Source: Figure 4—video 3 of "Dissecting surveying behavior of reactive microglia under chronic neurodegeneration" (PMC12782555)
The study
The authors film acute cerebral cortex slices from prion-infected and non-infected mice to examine how microglia interact with neurons during chronic neurodegeneration.

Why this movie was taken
It is one of several recordings of individual myeloid cells in infected tissue. The slice is from a Cx3cr1/EGFP mouse (EGFP replaces part of Cx3cr1) infected with the SSLOW prion strain, at the advanced disease stage. Green is EGFP, expressed in myeloid cells (microglia and any infiltrating cells). Blue is Hoechst, a nuclear dye; the paper uses it to show neuronal nuclei. Single panel, 10x objective, z-stacks of 10 planes about 2 µm apart. Fixed dashed rectangles with green numbers 1-3 mark EGFP-positive cells chosen by the authors; dashed circles mark neurons, two numbered 1 and 2 in white, the one inside rectangle 3 unnumbered. The extra white 1 beside rectangle 2 is unexplained. One image every 5 min for 3 h; the file has more frames than time points, and player controls are visible in the last frame. Scale bar 20 µm.

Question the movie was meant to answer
What do the bodies and processes of the marked EGFP-positive cells do over 3 h, and how do they relate to the circled neurons?

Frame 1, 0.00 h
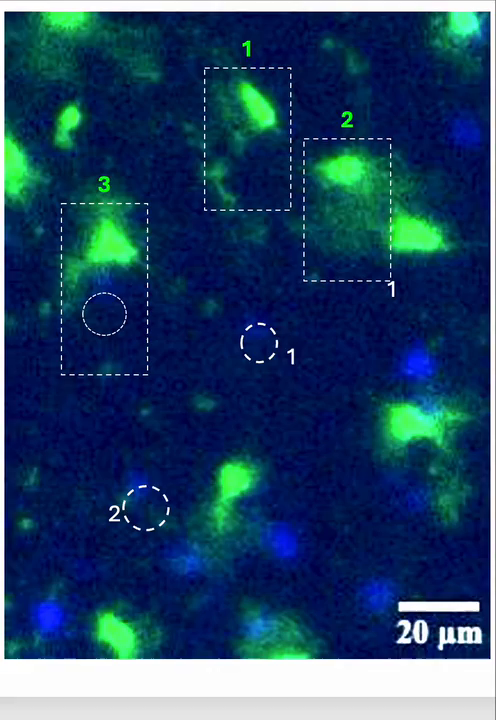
The system is prion-infected cortex late in disease, where microglia live among stressed neurons. In mice with this prion strain, most granular misfolded prion protein sits in the microglia, only a little in neurons, and microglia partly envelop cortical neurons that still lack apoptotic markers [PMC11601909]. In healthy cortex, a microglial body stays largely in place while thin, branched processes extend and retract, sampling synapses and neuronal cell bodies and detecting cues such as extracellular ATP/ADP. Chronic disease makes microglia reactive, and this recording asks whether they still survey from a fixed spot or move their whole bodies, and whether either brings them to neurons.

At the start, the EGFP-expressing cells already look reactive: unlike the branched cells of the study's non-infected slice, their bodies are compact, wedge-shaped or triangular, with at most a few short, stout extensions, although 10x imaging could miss fine branches. Cell 1 is elongated, with separate faint EGFP patches below it that could be its own process or another cell's. Cell 2 sits above a diffuse EGFP haze, perhaps a thin or out-of-focus extension, and close to an unmarked neighbour. Cell 3 has a dim extension running down one side toward its circled neuron, but its body is still several micrometres away. No bright EGFP-positive body covers any circled neuron, and Hoechst there is weak. EGFP alone cannot separate resident microglia from infiltrating myeloid cells, and slicing itself may activate them.

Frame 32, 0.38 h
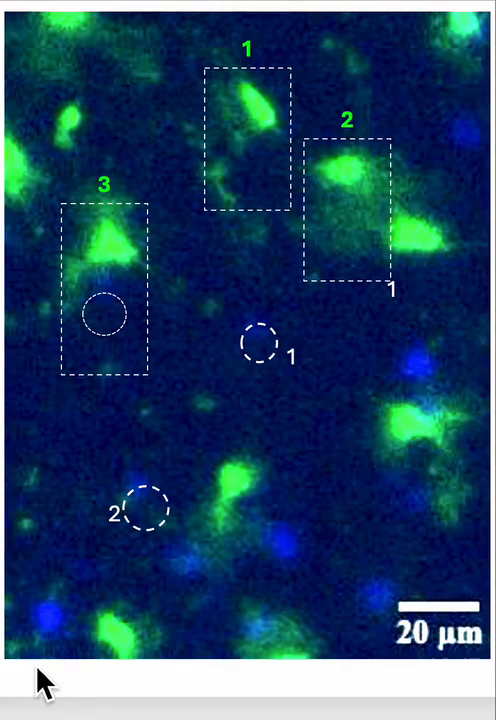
None of the EGFP-expressing cells visibly changes over this interval. Cells 1, 2 and 3 keep the same bodies and dim extensions, and no cell comes closer to a circled neuron.

This probably isn't biological stillness. At one stack every 5 min, 0.38 h should span four or five time points, and in living tissue even stationary microglia would normally show some change in process tips or brightness. Here the faint EGFP haze and weak Hoechst signal repeat down to their grain, so the recording is most likely still holding its first image, and the elapsed time given by the label may not be real.

The interval therefore can't tell us whether these reactive cells are anchored, surveying with their processes or about to migrate. The gap between cell 3's body and its circled neuron remains the starting point against which to judge any later approach.

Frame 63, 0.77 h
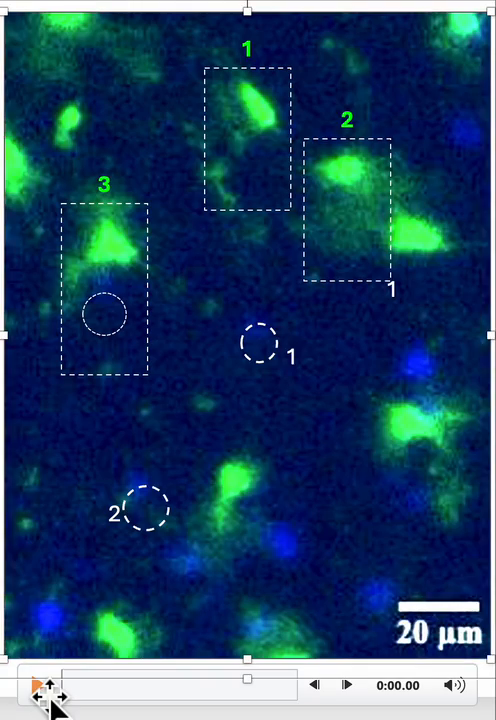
No biological time has passed yet: the player clock still reads 0:00.00, so the tissue is being shown at its first time point and the 0.77 h label isn't real elapsed time. This confirms the earlier suspicion that the recording was holding its first image.

The unchanged EGFP-expressing cells therefore say nothing about microglial behaviour. Cells 1, 2 and 3 keep exactly the same bodies and faint extensions, and cell 3's body remains short of its circled neuron, but this can't be read as anchoring, loss of process motility or a pause before migration. Nor does the constant weak Hoechst signal show that the circled neurons are stable. The opening arrangement, with reactive cells near but not over the circled neurons, is still the true zero point, and later changes should be timed from when playback begins.

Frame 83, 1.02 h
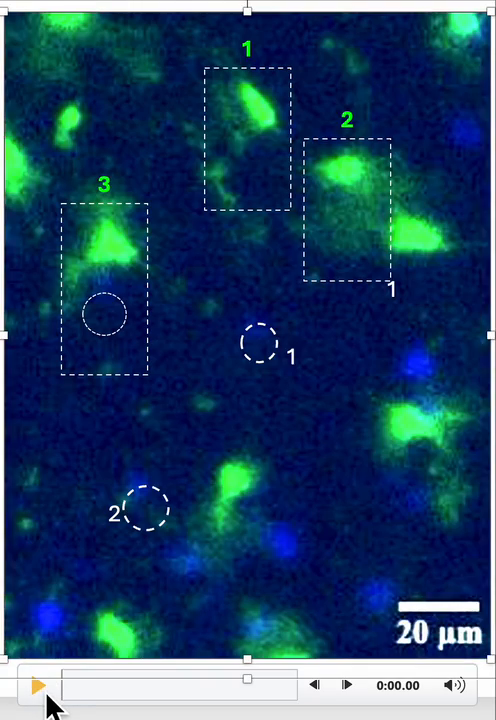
The EGFP-expressing cells are still at their first time point: the player clock reads 0:00.00 throughout, so this interval adds no biological time and says nothing about whether the microglia are surveying, anchored or about to move.

The held image does set the distances that any contact would have to cover. Cell 3's body lies roughly 7 µm from the edge of its circled neuron, close enough that a modest process extension or a small shift of the body could bridge it. Circled neuron 2 has an unmarked EGFP-positive cell about 10 to 15 µm away, but that cell's tapered extension points past it, toward other Hoechst-stained nuclei. Circled neuron 1 has no bright EGFP-positive body within about 25 µm, so a body-to-body contact there would probably require a cell to migrate. Thin processes too faint for this objective could already be touching any of these neurons.

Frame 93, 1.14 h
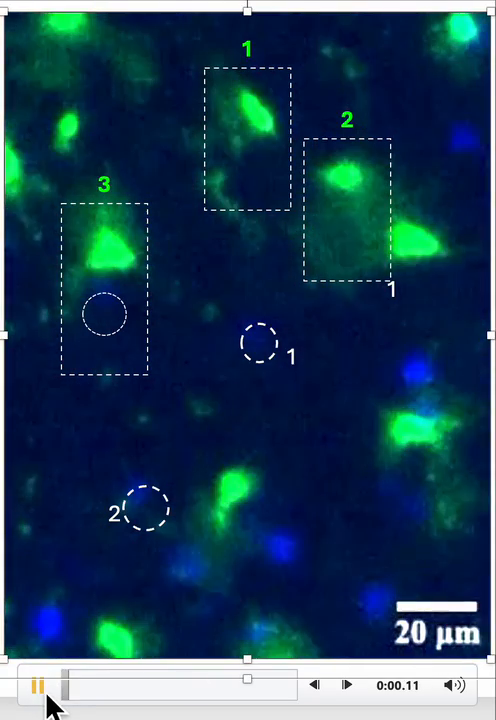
The tissue is now moving in real time, and the first thing it shows is a shared shift rather than migration. EGFP-positive bodies and Hoechst-stained nuclei move together by about 1.5 to 2 µm in the same direction, as expected from a settling slice or stage drift. Playback has advanced about 3%, so this is probably a single 5-min step. Cell 3's body appears closer to its circled neuron, but the circle is fixed while the tissue drifts, so most or all of that approach isn't the cell's own.

Against this drift, cell 2 changes most: its body becomes rounder and loses its pointed side, while the faint EGFP haze below it reaches farther down. Cell 3's dim side extension fades. Reactive microglia could do this by pulling in one protrusion and extending another through actin remodelling, but a slight focus change would look similar, especially as several other cells also look slimmer. No bright body covers a circled neuron.

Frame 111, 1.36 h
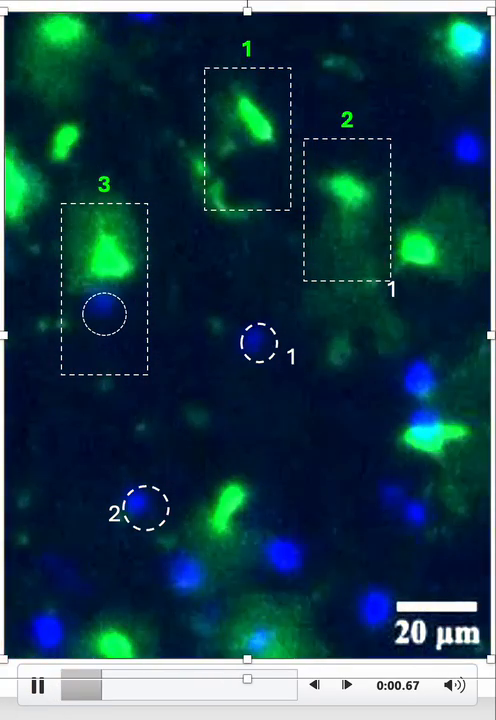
Over five playback steps (about 25 min if each is one stack), the reactive EGFP-expressing cells extend and reshape processes far more than they travel. Hoechst-stained nuclei drift together by about 2 µm, which explains most movement of cells 1 and 3. Cell 2 makes the largest change: the faint EGFP veil beneath it advances about 15 µm, mostly in the first 10-15 min, and divides into finger-like lobes, while its body shifts only about 1.5 µm beyond drift, flattens and tilts above a short stalk. A thin sheet pushed out ahead of a still body suggests actin-driven protrusion. Its unmarked neighbour meanwhile loses its pointed tip, becomes compact and gains a veil on its other side, and the cell near neuron 2 turns from a tailed teardrop into a rod.

The EGFP patches below cell 1 join into a curved rim around a dark, cell-sized space, possibly a process wrapping a cell body, though no nucleus is visible there.

The circled nuclei brighten along with most others, so dye uptake or focus is likelier than neuronal change. They reveal that cell 3's body was already within about 3–4 µm of its neuron's nucleus, so measuring to the circle overstated the separation; it could already touch the surrounding, unlabelled cell body.

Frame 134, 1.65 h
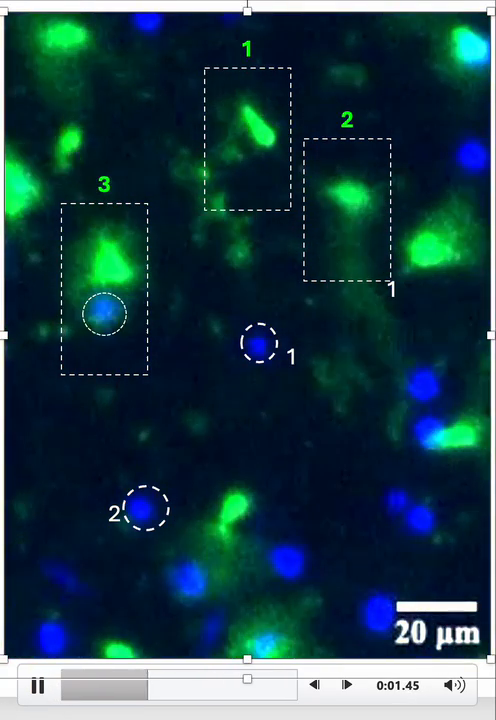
By about 35 min after the previous view (seven playback steps), EGFP has appeared over the circled neuron beside cell 3, while cell 3's body has stayed put. Its body and the surrounding Hoechst-stained nuclei move together by about 2 µm, so this isn't body migration. The overlap builds over the last 20 min or so rather than in one step, while most other brightly stained nuclei gain no EGFP, which favours a thin process spreading over or under the neuron. No distinct connecting process is visible, though, and another cell's process could look similar.

Cells 1 and 2 lengthen their faint processes while their bodies stay behind. Cell 1's rim turns into a chain of patches whose tip advances about 10 µm toward neuron 1, weakening the earlier wrapping interpretation. Cell 2's veil lengthens further and splits, one branch running to two unmarked nuclei near the edge of the field. Circled neurons 1 and 2 gain no bright EGFP-positive contact.

An unmarked cell does the reverse beside those nuclei: its EGFP-positive body, which overlapped one of them, uncovers it mostly in the last step. Its rear retracts about 5 µm while its front advances about 2 µm, suggesting contraction and detachment from a neighbour.

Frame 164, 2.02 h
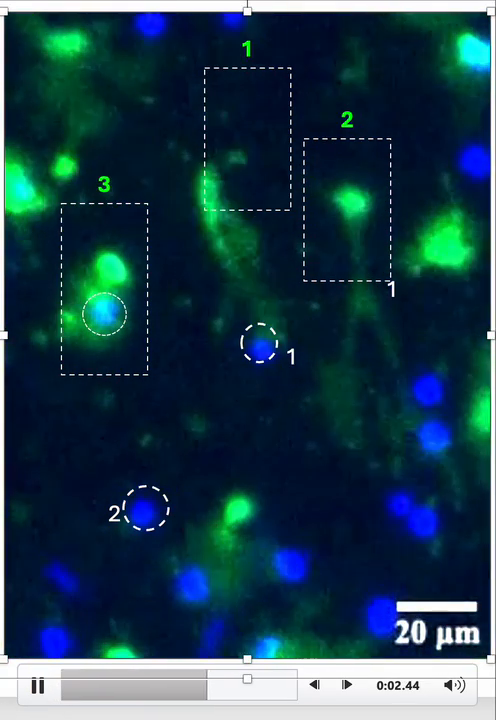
Cell 1 switches from remodelling to whole-body migration, while cell 3 spreads around its neuron. Over about 45 min of playback, cell 1's rod-shaped body shortens and rounds while the faint EGFP patches below it merge into a broad veil, then a stalk links the two. Within roughly the last 10 min the body flows along that track, bending round the dark space and moving about 20 µm, as its faint front reaches neuron 1 and begins to overlie its nucleus. The patches were therefore probably its leading process. Actomyosin contraction probably pulled the body into it. A small unmarked cell above cell 3 becomes two-lobed and shifts about 5–6 µm, perhaps similarly.

Cell 3 rounds up in place while EGFP over its neuron brightens and joins its body along one side. Dimmer EGFP also spreads round every side of the nucleus, including the far side, within about the first half hour. This fits a thin sheet enveloping the neuron, although a projection cannot prove that it closes. The nucleus stays visible inside.

Cell 2 stays anchored as its stalk sharpens into a long, forked process. The right-edge cell leaves the nucleus it had overlapped, so its earlier rear retraction was probably migration beginning.

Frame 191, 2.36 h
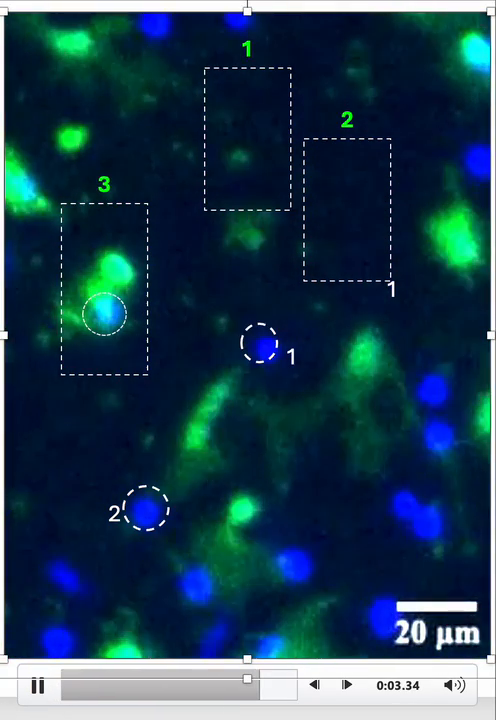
Cells 1 and 2 are now both migrating along processes they extended first, while cell 3 stays with its neuron. Over about 40 min of playback, cell 1 creeps at first, its leading process overlying neuron 1's nucleus for about 25 min as EGFP appears beyond it. Its body then elongates, slides past the nucleus and turns toward neuron 2, covering about 50 µm in the last 20 min, or 10–16 µm per step. The body itself touches or overlies neuron 1 for only about 10–15 min, and the nucleus stays in place with no visible engulfment. Cell 1's faint front now nears neuron 2, so it may be sampling neurons in sequence, or simply following a path that passes them.

Cell 2, anchored until now, narrows and glides nearly 40 µm along its process to the fork, speeding up from about 1.5 to 10 µm per step; the branches straddle a dark, cell-sized space. The process therefore guided the body, probably by adhesion at the front and contraction behind. The EGFP patch left on cell 1's track could be shed material or another cell.

Cell 3's body and the EGFP over its neuron persist, pointing to sustained contact, but the surrounding EGFP thins by about half on the side away from its body, so the wrapping is partly reversible.

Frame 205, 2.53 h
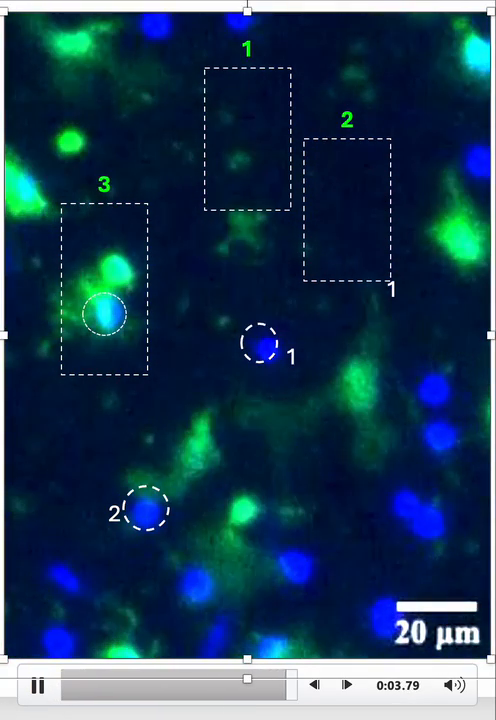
Cells 1 and 2 slow from fast travel to short advances, mostly by drawing up their rears. Over about 20 min of playback, cell 1's body becomes a compact wedge and moves about 7 µm toward neuron 2. The thin tail it had trailed back toward neuron 1 is withdrawn, ending that association, while a faint process reaches neuron 2's circle and begins to lie over its nucleus. No bright body covers neuron 2, so this is at most process contact, but it strengthens the idea of sequential visits without proving that neurons attract the cell.

Cell 2 rounds up, then advances about 8 µm into its fork as the branch farther from cell 1 fades, probably because one branch wins out. A new process then grows backward from its body, perhaps to probe the other way.

Cell 3 keeps its contact; EGFP lies mainly over one side of the nucleus, which remains visible, so full engulfment isn't evident. The patch on cell 1's track keeps sprouting short projections, making inert shed material less likely.

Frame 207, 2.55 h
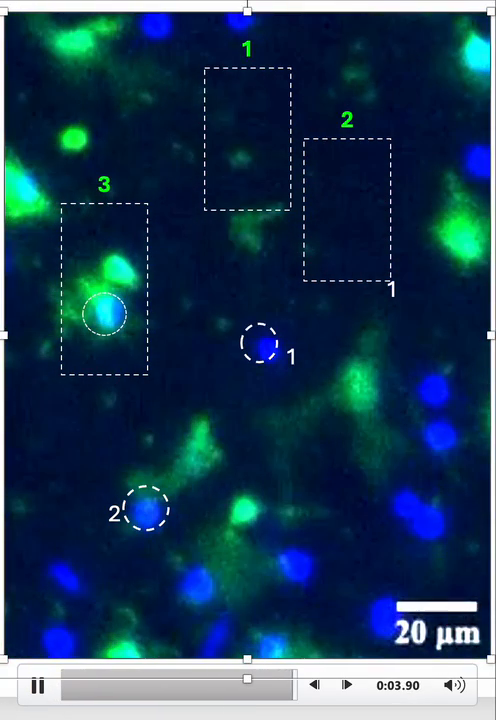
Within one playback step (about 5 min), cells 1 and 2 hold their positions and rework their processes, so the slowdown after their fast travel continues. Cell 1's body stays put but broadens into a triangle at its base, while its faint process reaches farther over neuron 2. That nucleus looks paler because EGFP signal over it has risen again, while the other circled and nearby nuclei keep their usual look. A thin EGFP-positive process lying over or under the neuron is therefore likelier than a dye change, and no bright body covers it.

Cell 2's backward process shortens and blurs, and the broad veil toward cell 1 thins to a slanting strand. A third extension, running on past its body in the direction it had travelled, persists. With processes pointing several ways, the cell probably has not settled on a direction.

Cell 3's rounded body becomes a tilted wedge without leaving its site, and EGFP still covers one side of its neuron's nucleus, so sustained contact does not require a rigid cell body. The patch on cell 1's track draws in its lower projections, consistent with living protrusions.

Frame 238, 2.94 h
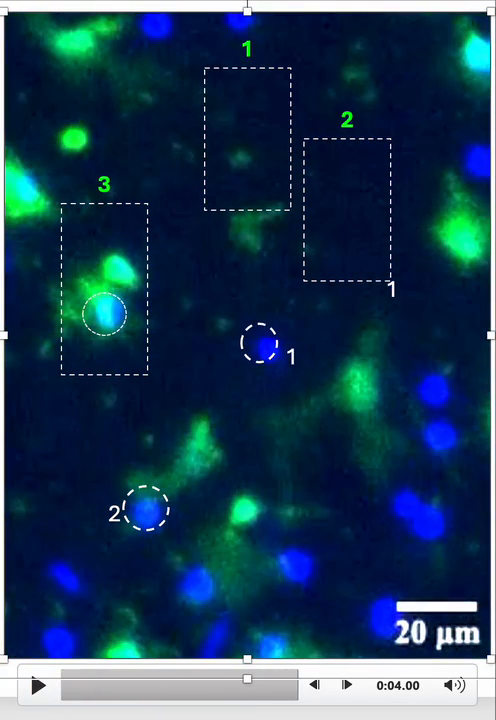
No further biology is recorded here: playback has ended at 0:04.00 and every EGFP-expressing cell and Hoechst-stained nucleus holds its last shape. The stillness therefore doesn't mean that cells 1 and 2 have stopped migrating or that cell 3's contact has become permanent.

The final state leaves two behaviours side by side. Cell 3 remained with its neuron, EGFP brightest over one side of a still-visible nucleus, which fits sustained partial wrapping better than completed engulfment. Elsewhere, most neurons that microglia envelop in prion-infected mice are likewise only partly encircled [PMC11601909]. Cell 1 passed neuron 1 and ended with its body short of neuron 2, with only a faint process over that nucleus; whether that becomes body contact stays unresolved. Cell 2 ended well away from both numbered neurons, its processes pointing several ways, so migration need not end at a marked neuron. Whether these are different cell states or phases of one cycle of moving and contacting, three cells cannot say.

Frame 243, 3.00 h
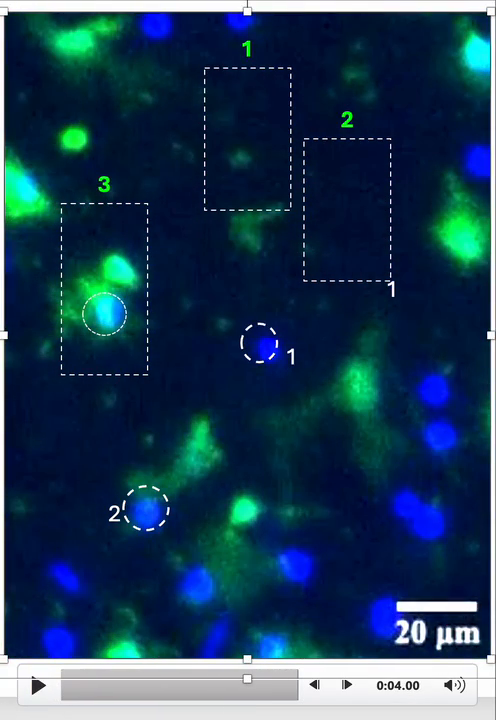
The tissue adds no further behaviour: the player clock stays at 0:04.00 and every EGFP-expressing cell and Hoechst-stained nucleus keeps its last shape, so this is still the final time point.

That endpoint answers the movie's question only in part. The starting sites of cells 1 and 2 no longer hold bright EGFP-positive bodies, while cell 3 remains beside its neuron. Reactive myeloid cells in this slice can therefore either relocate their whole bodies, by about 80 µm for cell 1 and nearly 50 µm for cell 2, or keep a prolonged association with one neuron. The outlines of cells 1 and 2 overlap from each image to the next, probably 5 min apart, so their identities are well supported even over the fastest stretches. The movie doesn't show what holds cell 3 or releases the others. In the study's non-infected slice, branched microglia keep their bodies nearly in place for 6 h, so whole-body travel fits the diseased state, but comparing single slices cannot assign it to prion infection.

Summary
In this prion-infected cortex, reactive EGFP-positive myeloid cells extend processes, move their whole bodies along them, or stay with one neuron. Real time is compressed: labels up to 1.02 h hold the first image, and 36 images, probably 5 min apart, then cover about 175 min (minutes below are estimated from the player clock).

For about the first 65 min (to label 1.65 h), the bodies of cells 1–3 barely move beyond tissue drift, but cell 2 pushes out a long, forked process, the patches leading from cell 1 lengthen toward neuron 1, and EGFP gathers over cell 3's neuron, where it persists for the remaining 110 min. By about 110 min (2.02 h), cell 1's body has moved about 20 µm along its process and EGFP surrounds cell 3's neuron. By about 150 min (2.36 h) cell 1 has passed neuron 1, and cell 2 has glided nearly 40 µm along its own process. Both then slow (2.53 h), while cell 1's faint process reaches neuron 2. Protrusion, adhesion and actomyosin contraction probably drive these moves. Labels 2.94–3.00 h hold the last image.

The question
Partly answered. Cells 1 and 2 extend processes and then relocate their bodies, by about 80 and nearly 50 µm; their outlines overlap from image to image, so identity is well supported. Cell 1's process lies over neuron 1 for about 25 min, then its body touches or overlies it for 10–15 min (2.02–2.31 h), leaving the nucleus in place. It ends with a faint process over neuron 2 (2.53–3.00 h). Cell 2 reaches neither numbered neuron. Cell 3 stays put and changes shape; its EGFP spreads round the whole nucleus, then thins on the far side (1.65–3.00 h), consistent with reversible, mostly partial envelopment. True membrane contact, engulfment and attraction to neurons aren't shown.

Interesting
1. The bodies of cells 1 and 2 follow processes laid down 30–90 min earlier, cell 2 speeding up and slowing down smoothly. The process may choose the route and contraction then move the body. Moderately sure of the order, not of the force. Test with one-minute 3D imaging and myosin II inhibition.

2. Cell 1 leaves neuron 1 after about 40 min, mostly of process contact, whereas cell 3 stays for nearly two hours. Neurons may differ in surface "eat-me" or stress signals, or the cells may be in different states. Low confidence: there is one example of each, and Hoechst alone doesn't prove a nucleus is neuronal. Test by measuring many dwell times with a neuronal membrane reporter, then staining for PrP and phosphatidylserine.

3. Cells 1 and 2 and the unmarked right-edge cell relocate only after about an hour. A shared trigger is unlikely to be general: processes were growing from the first minutes, and cells in two other advanced-stage movies of the study travel within the first half hour. Each cell may move when its process is ready. Low confidence. Test by timing process growth and departure in many cells, with and without P2Y6 inhibition, which the study's treated slices link to reduced mobility.

